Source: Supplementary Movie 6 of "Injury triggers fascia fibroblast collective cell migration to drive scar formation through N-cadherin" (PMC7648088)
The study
The authors film fibroblasts in mouse skin wounds and in skin-fascia explants to study how they behave during scarring. The explants are 2-mm full-thickness discs of newborn mouse back-skin (epidermis, dermis, panniculus carnosus muscle and fascia), cultured submerged with the fascia side up.

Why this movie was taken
It follows En1-lineage fibroblasts (cells with past Engrailed-1 expression) across a whole untreated explant from an En1Cre;R26LSL-H2B-mCherry mouse. H2B-mCherry marks the nuclei of these cells, so they can be tracked by computer; the red dots are presumably these nuclei. The paper does not say what the green signal is. One 3D multiphoton view, seen obliquely from the side, in a box with grid lines. Tracks are coloured by time, blue at the start to red at the end; a small time colour bar is at bottom right. Imaged from 72 to 96 h of culture, z-stacks every 15 min; the file has 56 frames, so the time per video frame is unsure. The scale bar is at bottom left; its label is too small to read with certainty.

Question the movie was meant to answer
Do these fibroblasts move within the explant during this day of culture, and if so, how and where?

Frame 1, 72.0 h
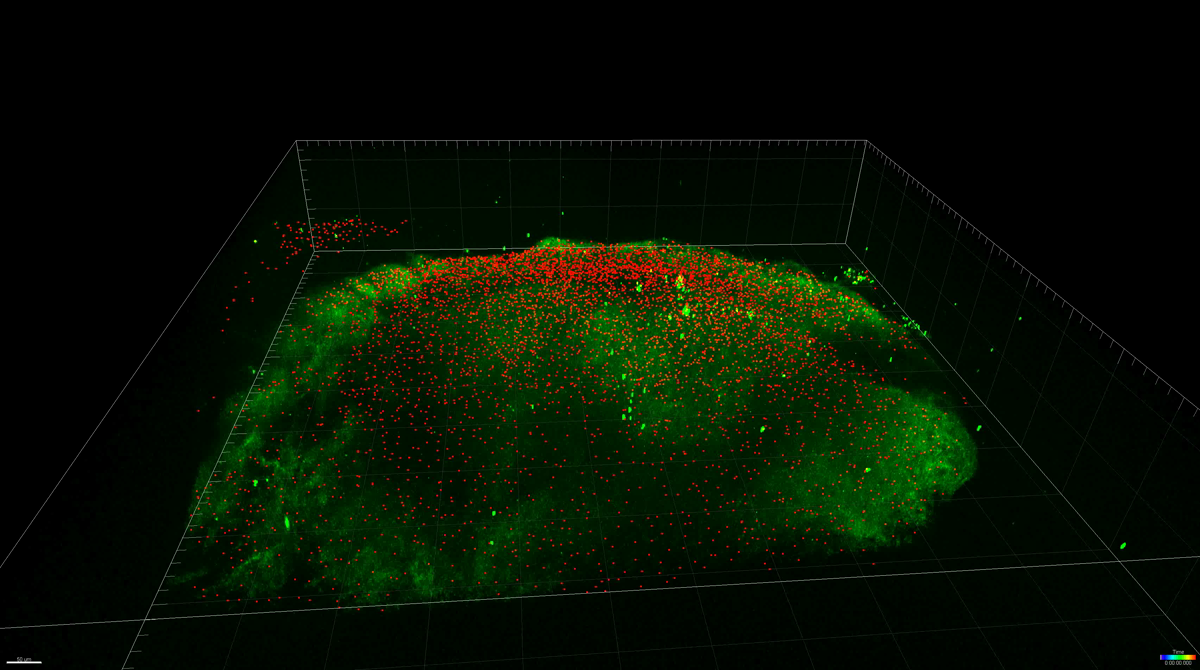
The explant is a living disc of newborn back-skin, cultured with its fascia, the loose connective tissue beneath the panniculus carnosus muscle, facing up. En1-lineage fibroblasts live in both dermis and fascia; in other work on back-skin wounds they deposit most of the scar matrix. Fibroblasts generally move by gripping collagen fibres through integrins and pulling with actomyosin, so they can crawl, or drag the matrix and one another along. Cutting out the disc severs the tissue all round and releases its resting tension, which probably acts as an injury signal. Tracking H2B-mCherry nuclei tests whether these cells stay put, wander singly or travel together on the fourth day of culture.

At 72 h the lineage already populates the whole explant: thousands of separate nuclei, sparse nearer the viewer and packed along the far, raised margin. The oblique view crowds distant nuclei, so this gradient alone does not prove that cells have gathered there. A few nuclei lie beyond the far margin, perhaps in tissue that gives little green signal. That signal, possibly matrix or autofluorescence, outlines a domed disc with thick, rounded edges, which would fit tissue that has recoiled or contracted. No tracks have built up, so movement cannot yet be judged.

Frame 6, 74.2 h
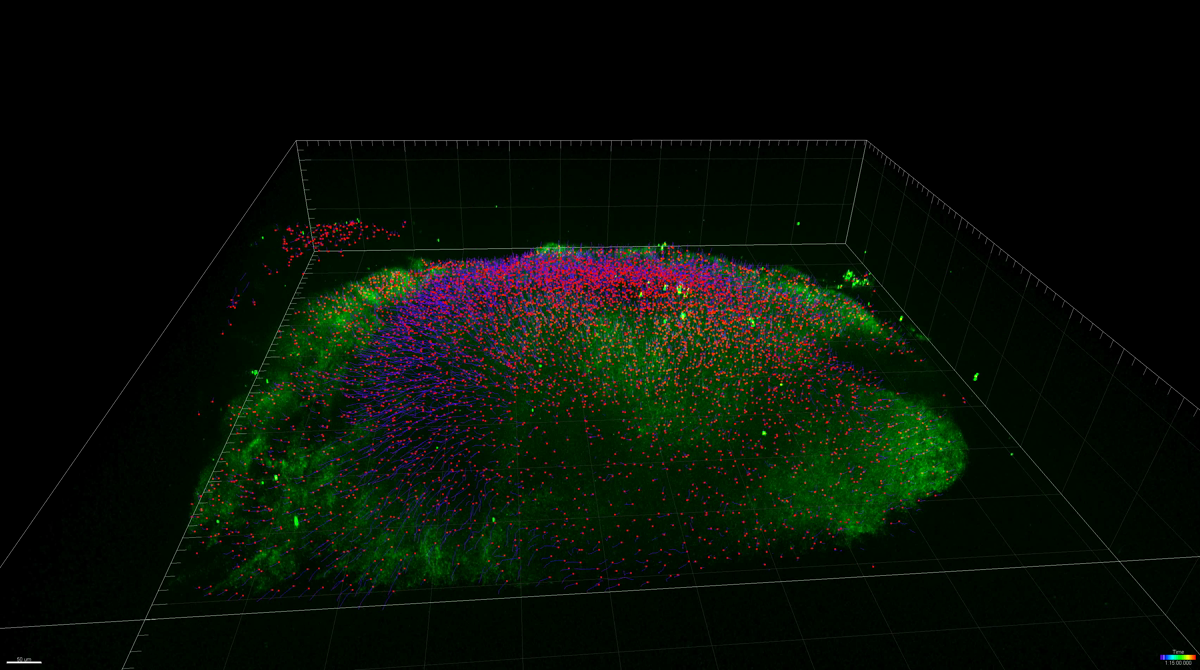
The En1-lineage fibroblasts are moving, and neighbours move together. Within the first few intervals their nuclei leave nearly parallel tracks that lengthen steadily, longest in one lateral flank and also clear along the far margin, while many nuclei in the centre and opposite half have barely moved. Track direction turns gradually around the flank to form a fan. Simple drift of the disc would give every nucleus the same track, and independent wandering would give crossing ones, so this looks like a coherent flow or deformation.

The direction is probably inward: the rounded lobe opposite and parts of the other margins draw slightly toward the middle. Fibroblasts pulling on shared collagen, or on each other through adhesions, could do this. Nuclear tracks cannot separate active crawling from cells carried by contracting matrix. The on-screen clock appears to read 1 h 15 min, matching five 15-min steps, so the motion is faster than the 2.2 h label implies.

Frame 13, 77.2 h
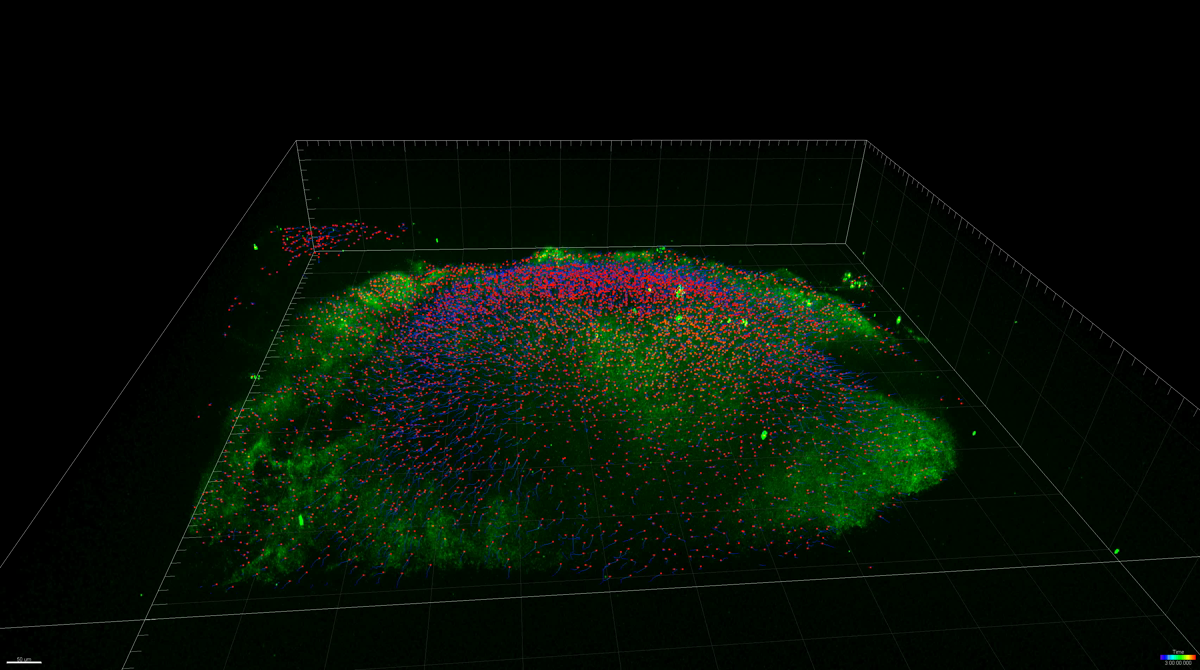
The En1-lineage fibroblasts keep flowing inward as a sheet, and more of the explant now takes part. The fan of nuclei in the fast flank has shifted toward the centre with its curved pattern intact. Parallel tracks have also appeared on the opposite side, beside the cleft near the rounded lobe, and along the near margin. That lobe, the near edge and the far margin have all drawn in slightly, so movement from several sides supports contraction of the whole disc over simple drift.

The earliest track segments have disappeared, so each track shows only recent travel; the flank tracks now look somewhat shorter, suggesting that its cells have slowed. Tension there may be rising as slack matrix is taken up, while pull spreads through collagen or cell contacts to quieter regions. That is a guess: the nuclei still cannot show whether cells crawl or ride on the matrix. Central nuclei remain the slowest, as expected near a point of convergence.

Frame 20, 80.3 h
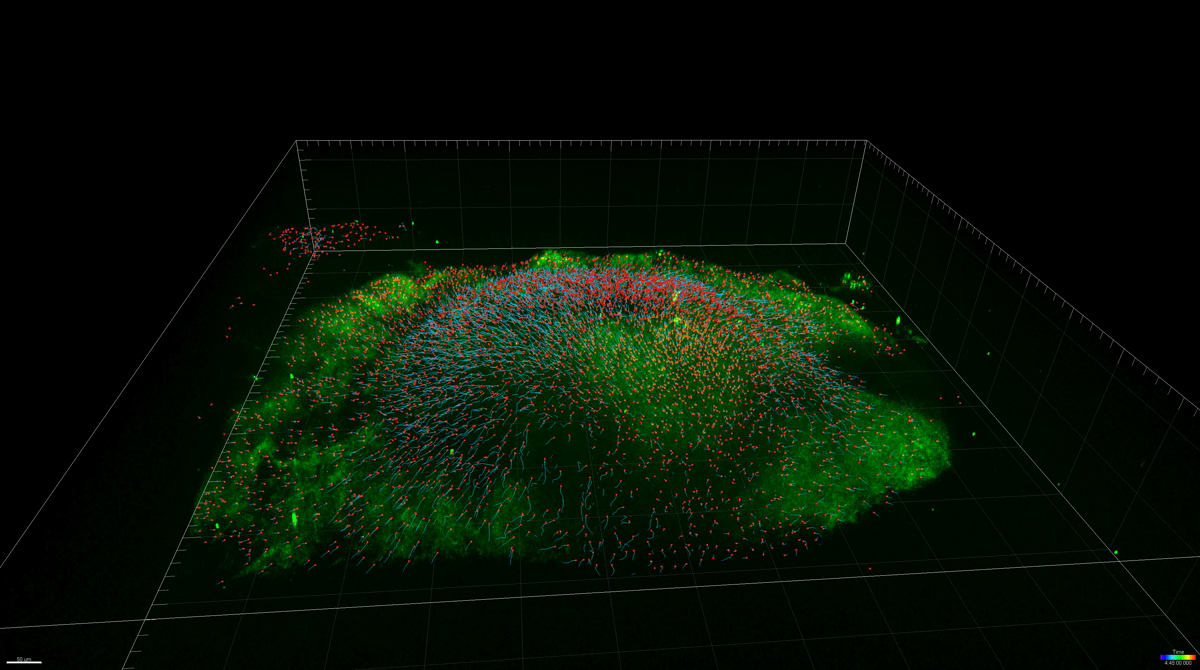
The En1-lineage fibroblasts are now converging from several sides on the middle of the explant, because cells near the viewer's margin, almost still before, have begun to travel inward. The flank fan looks denser as longer histories build up behind its nuclei, but these cells cover about the same distance per interval as before: their early burst has settled into a steady pace. Nuclei sit at the inward ends of their tracks, confirming the direction, while those around the bright central patch still move little.

The disc draws in unevenly. A top-down recording of what appears to be the same explant (Supplementary Movie 5) shows its outline about a tenth smaller than at the start, with the near, far and lobe edges retracting while the outer rim on the fan's side stays put. Cells just inside that rim nonetheless travel far. Probably a compliant layer, perhaps fascia, is gathering inward, free to pull in its edge on three sides but anchored or stiff on the fourth. Neighbours keep nearly parallel paths with little crossing, which fits mechanical coupling through matrix or cell contacts, though shared guidance along aligned fibres remains possible.

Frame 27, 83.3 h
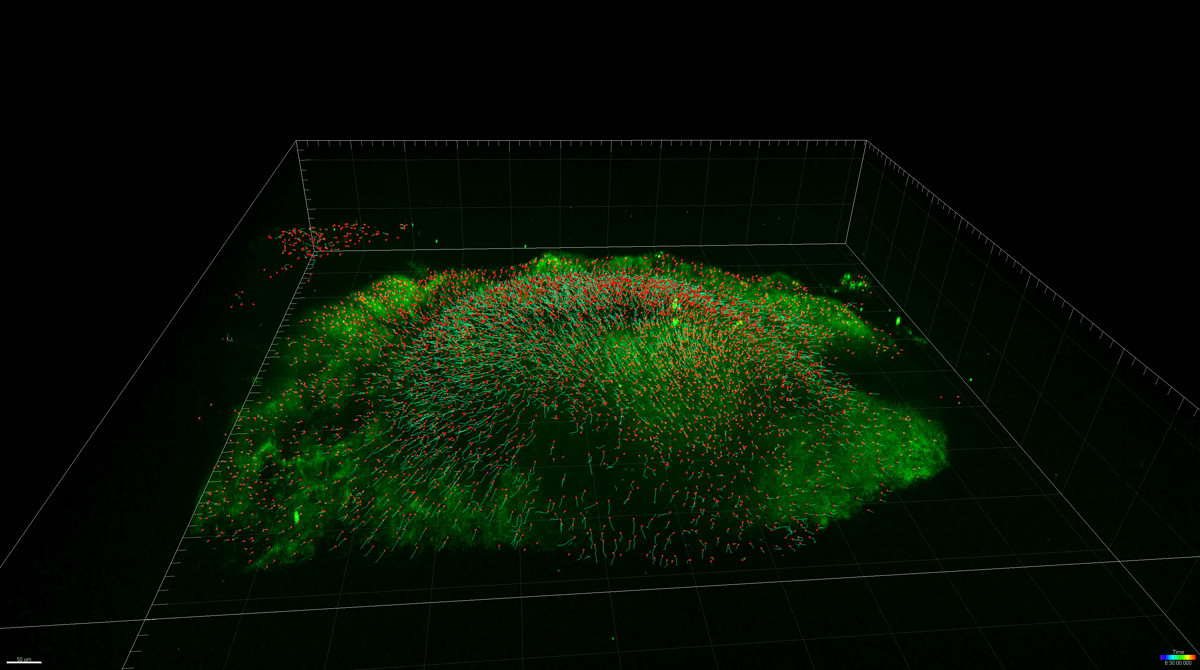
The inward flow of En1-lineage fibroblasts has reached the middle of the explant. Nuclei on the flank-facing side of the bright central patch, which earlier barely moved, now trail lengthening tracks that continue the line of the fan, and this side of the patch shifts slightly away from the flank. The patch is therefore not a fixed anchor, as my earlier notes implied; the point of convergence probably lies beyond it, toward the rounded lobe. Near-margin fibroblasts also travel farther, heading into the disc, while the outer rim hardly retracts.

Quiet cells joining in the direction of their moving neighbours suggests that pull is passed through shared collagen or cell-cell adhesions such as cadherins. A diffusible attractant from the centre could also align paths, but would less easily explain why central tissue itself shifts. Active crawling and passive carriage remain unresolved. The on-screen clock appears to advance only about 1 h 45 min, so this recruitment is fairly quick.

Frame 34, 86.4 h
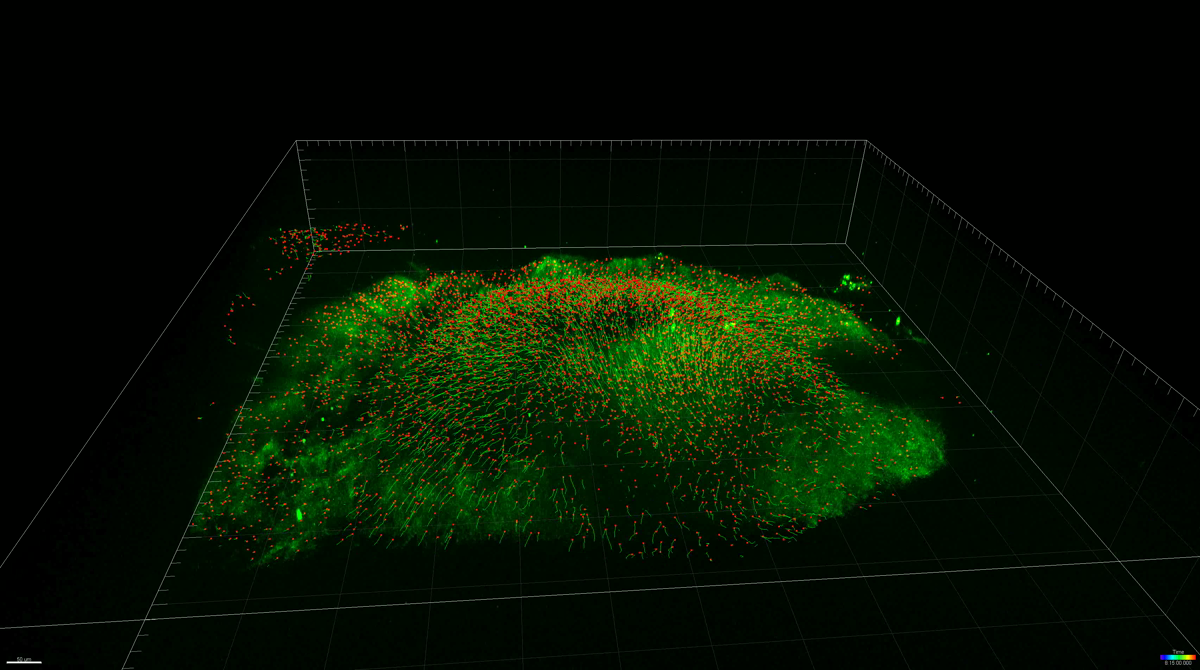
The En1-lineage fibroblasts sustain their inward flow in much the same pattern, slackening a little in the flank. Flank tracks remain long and nearly parallel, although cells there now cover roughly a tenth less distance per interval. Near-margin fibroblasts keep advancing inward and their edge draws in slightly, while nuclei in the rim outside the fan still travel little. The flank-facing side of the bright patch continues to move away from the flank, so its recruitment has lasted. Seen from above in the companion recording, the patch and the tissue on its near side have also begun to creep toward the far edge.

This persistence makes simple elastic recoil from the original cut unlikely, as it should have faded long before the fourth day, although slow relaxation of the matrix could contribute. Fibroblasts are probably doing continuous actomyosin work, dragging a shared, yielding matrix or crawling while attached to one another. The mismatch with the slow rim should stretch or shear the tissue between them, but without a matrix or adhesion marker that remains a guess. The on-screen clock again advances only about 1 h 45 min.

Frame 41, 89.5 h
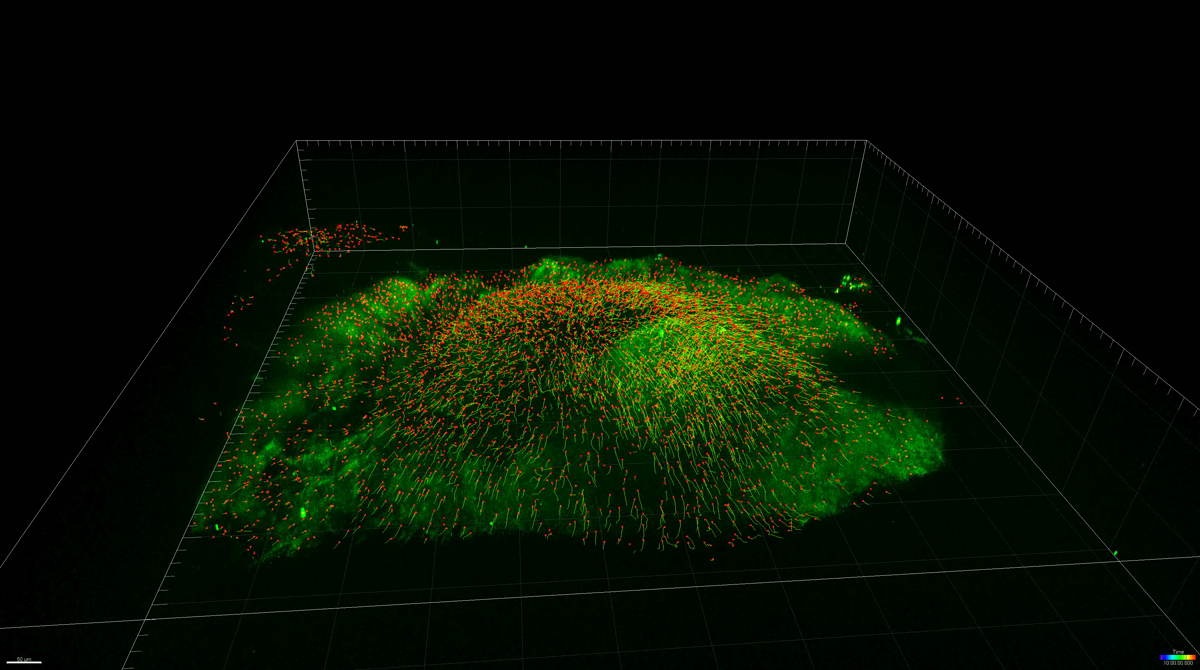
The steady inward flow of En1-lineage fibroblasts is broken by a sudden local surge. Between about 9 h and 9 h 30 min on the clock, cells in and on the near side of the bright patch lurch together toward the far edge, by about one nuclear length as seen from above in the companion recording. Their near-half tracks lengthen sharply, and lobe-side tracks also fan in toward the patch. The patch becomes more compact, narrowing the dark gap before the far arc, and the surge then dies away over the following half hour. Flank cells meanwhile slow, and the point of convergence shifts beyond the patch toward the far margin.

The flank, far arc, rim and detached strip of nuclei do not share the jump, so it is not a shift of the whole explant. Tissue between the near edge and the patch must stretch, while that between the patch and the centre is squeezed, which would favour a fold or mound. A local attachment probably gave way under accumulated pull; a burst of contraction is less likely at this abruptness but not excluded. Nuclei crowd around the patch through tissue compaction; proliferation need not be invoked over so short a time.

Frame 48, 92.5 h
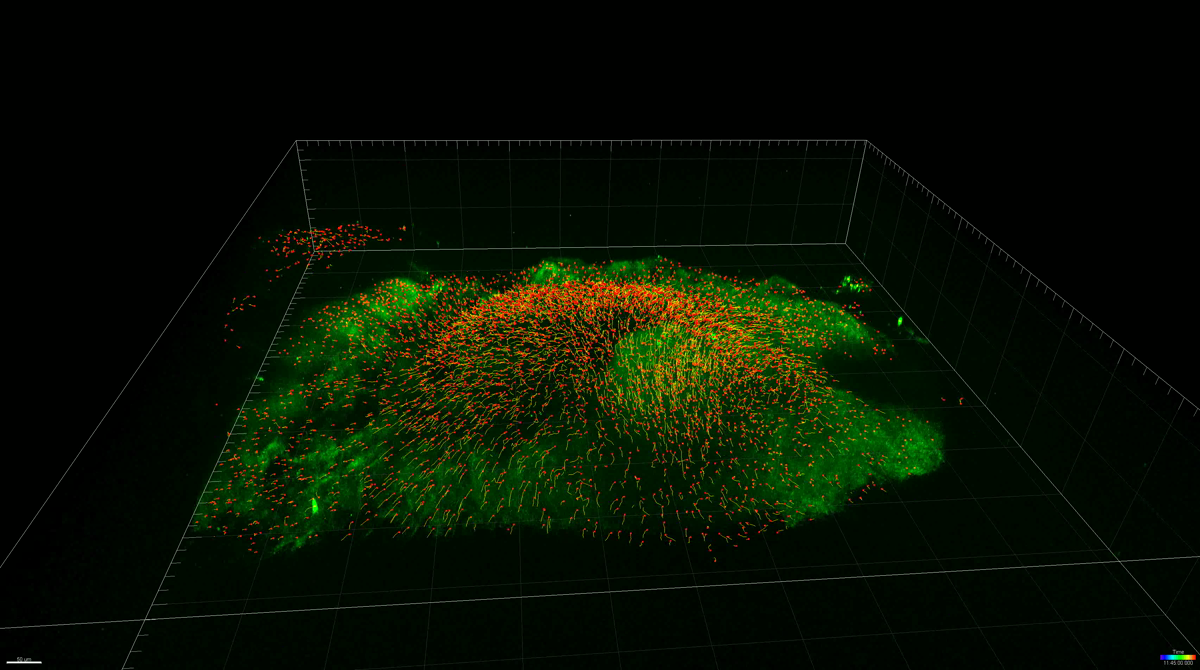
The surge is over, and the En1-lineage fibroblasts return to a slower, more even convergence. Near-margin and lobe-side tracks shorten, and many bend or hook, recording how these cells turned into the jump and out of it. Flank cells regain some speed, with most nuclei still at the inward ends of their tracks.

The bright patch now moves down the view and the dark gap behind it widens, with its nuclei trailing parallel tracks. This looks like a slip back toward the near margin, but the companion top-down recording shows no such return: there the patch creeps a little farther toward the far edge, by less than half a nuclear length. The tissue is therefore probably moving in depth, sinking or rolling over as a unit. The compaction from the surge has been kept, which is unlike an elastic rebound and fits a layer that has yielded and settled in a new position.

The patch's nuclei descend together while neighbours outside keep their own inward course. Such shared vertical motion suggests that some nuclei are carried by the tissue; it does not exclude active crawling elsewhere. Pull by contracting fibroblasts on matrix beneath the patch could draw it down, though slumping of the mound is also possible.

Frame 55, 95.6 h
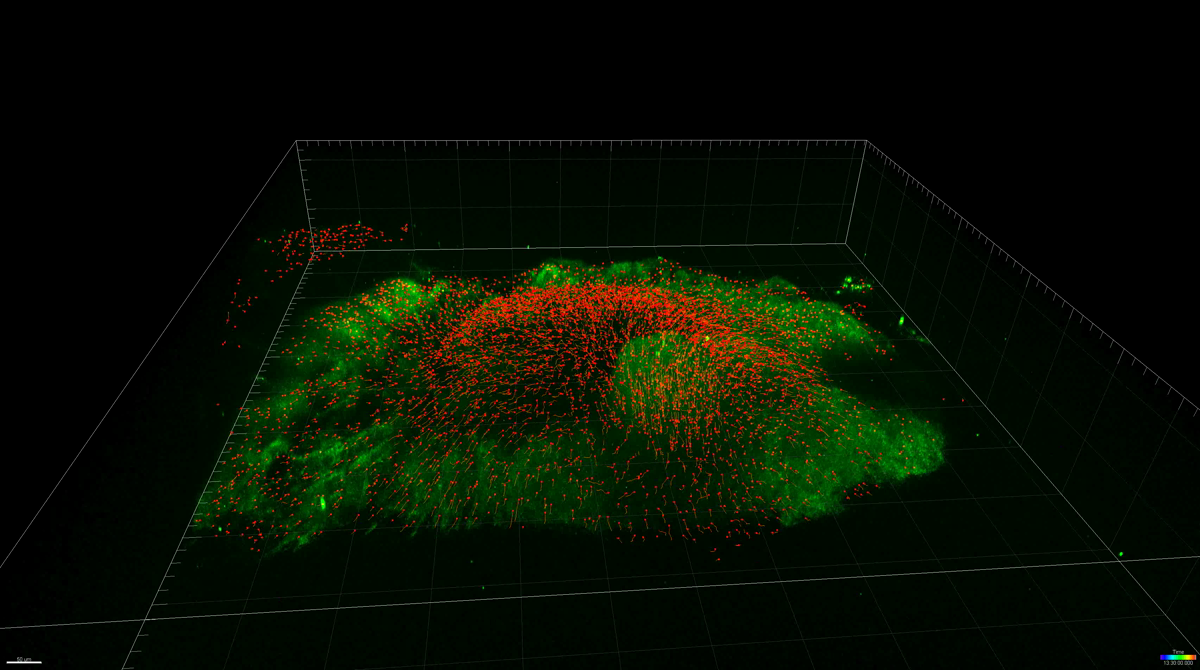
The collective flow of En1-lineage fibroblasts continues at nearly the same pace. Tracks look shorter in the flank fan and near half, but the nuclei themselves cover only about a tenth less distance per interval than before, so much of the apparent stop comes from how the tracks are displayed. Near-margin and flank nuclei still sit at the inward ends of their tracks.

The bright patch keeps descending in the view as steadily as before, and the gap behind it stays wide, while from above its position hardly changes. It has therefore stopped travelling across the explant and probably still moves in depth. A node that is held sideways by pulls from all round, yet drawn down or rolled under, would behave this way; slumping remains an alternative.

Over about 13.5 h on the clock, these fibroblasts do move: as neighbouring groups, mainly inward, fastest at the start, with one abrupt local surge. The slow decline since the first hours may mean that contractile pull is meeting more resistance from compacted matrix, or that contractility or culture health is falling. Coordinated motion favours mechanical coupling over independent wandering, but nuclei alone cannot separate crawling from carriage by matrix.

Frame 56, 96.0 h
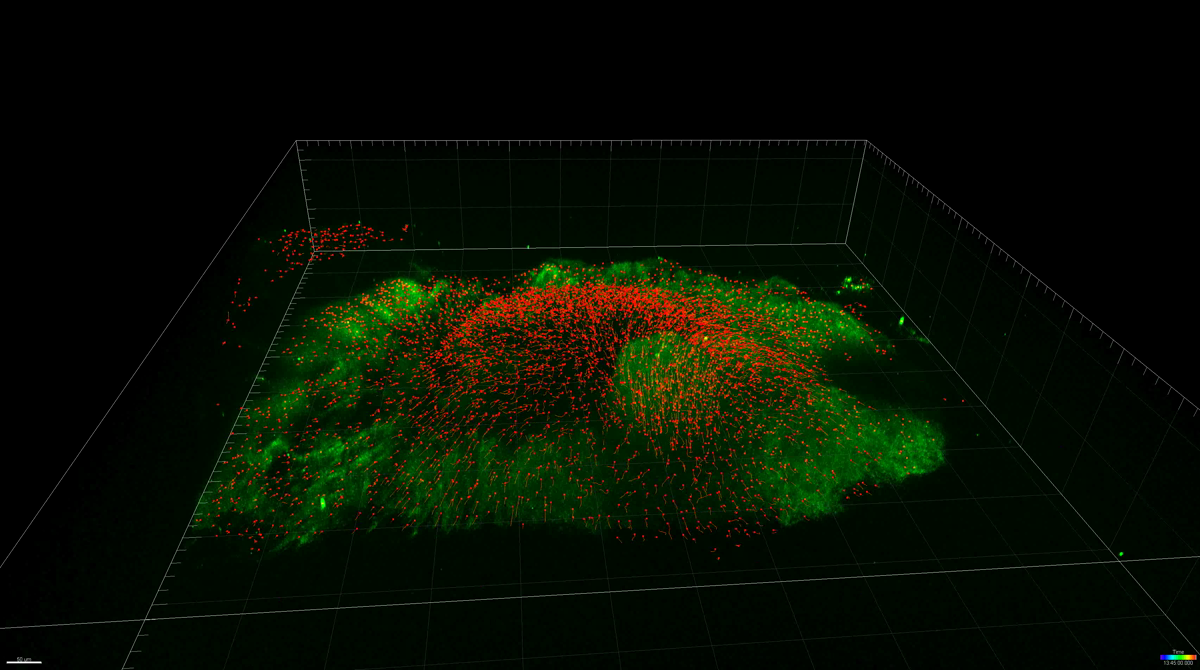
The En1-lineage fibroblasts barely change over this last interval: the patch, the dark gap behind it and the outer rim keep nearly the same places, and the tracks keep almost the same lengths and directions. The clock advances only 15 min, so this shows that the tissue neither recoiled nor surged, but it is too short to reveal a trend.

Where nuclei are sparse enough to read, in the near half and the adjoining flank, most still sit at the inward ends of their tracks and step slightly inward. Convergence has therefore not ended at the close of the movie, and a mechanical balance has not clearly been reached. Some bent paths near the middle remain as a record of the changed course. The mechanism stays unresolved: probably actomyosin pull shared through matrix or cell contacts, which would need those linkages or contractility to be blocked to test.

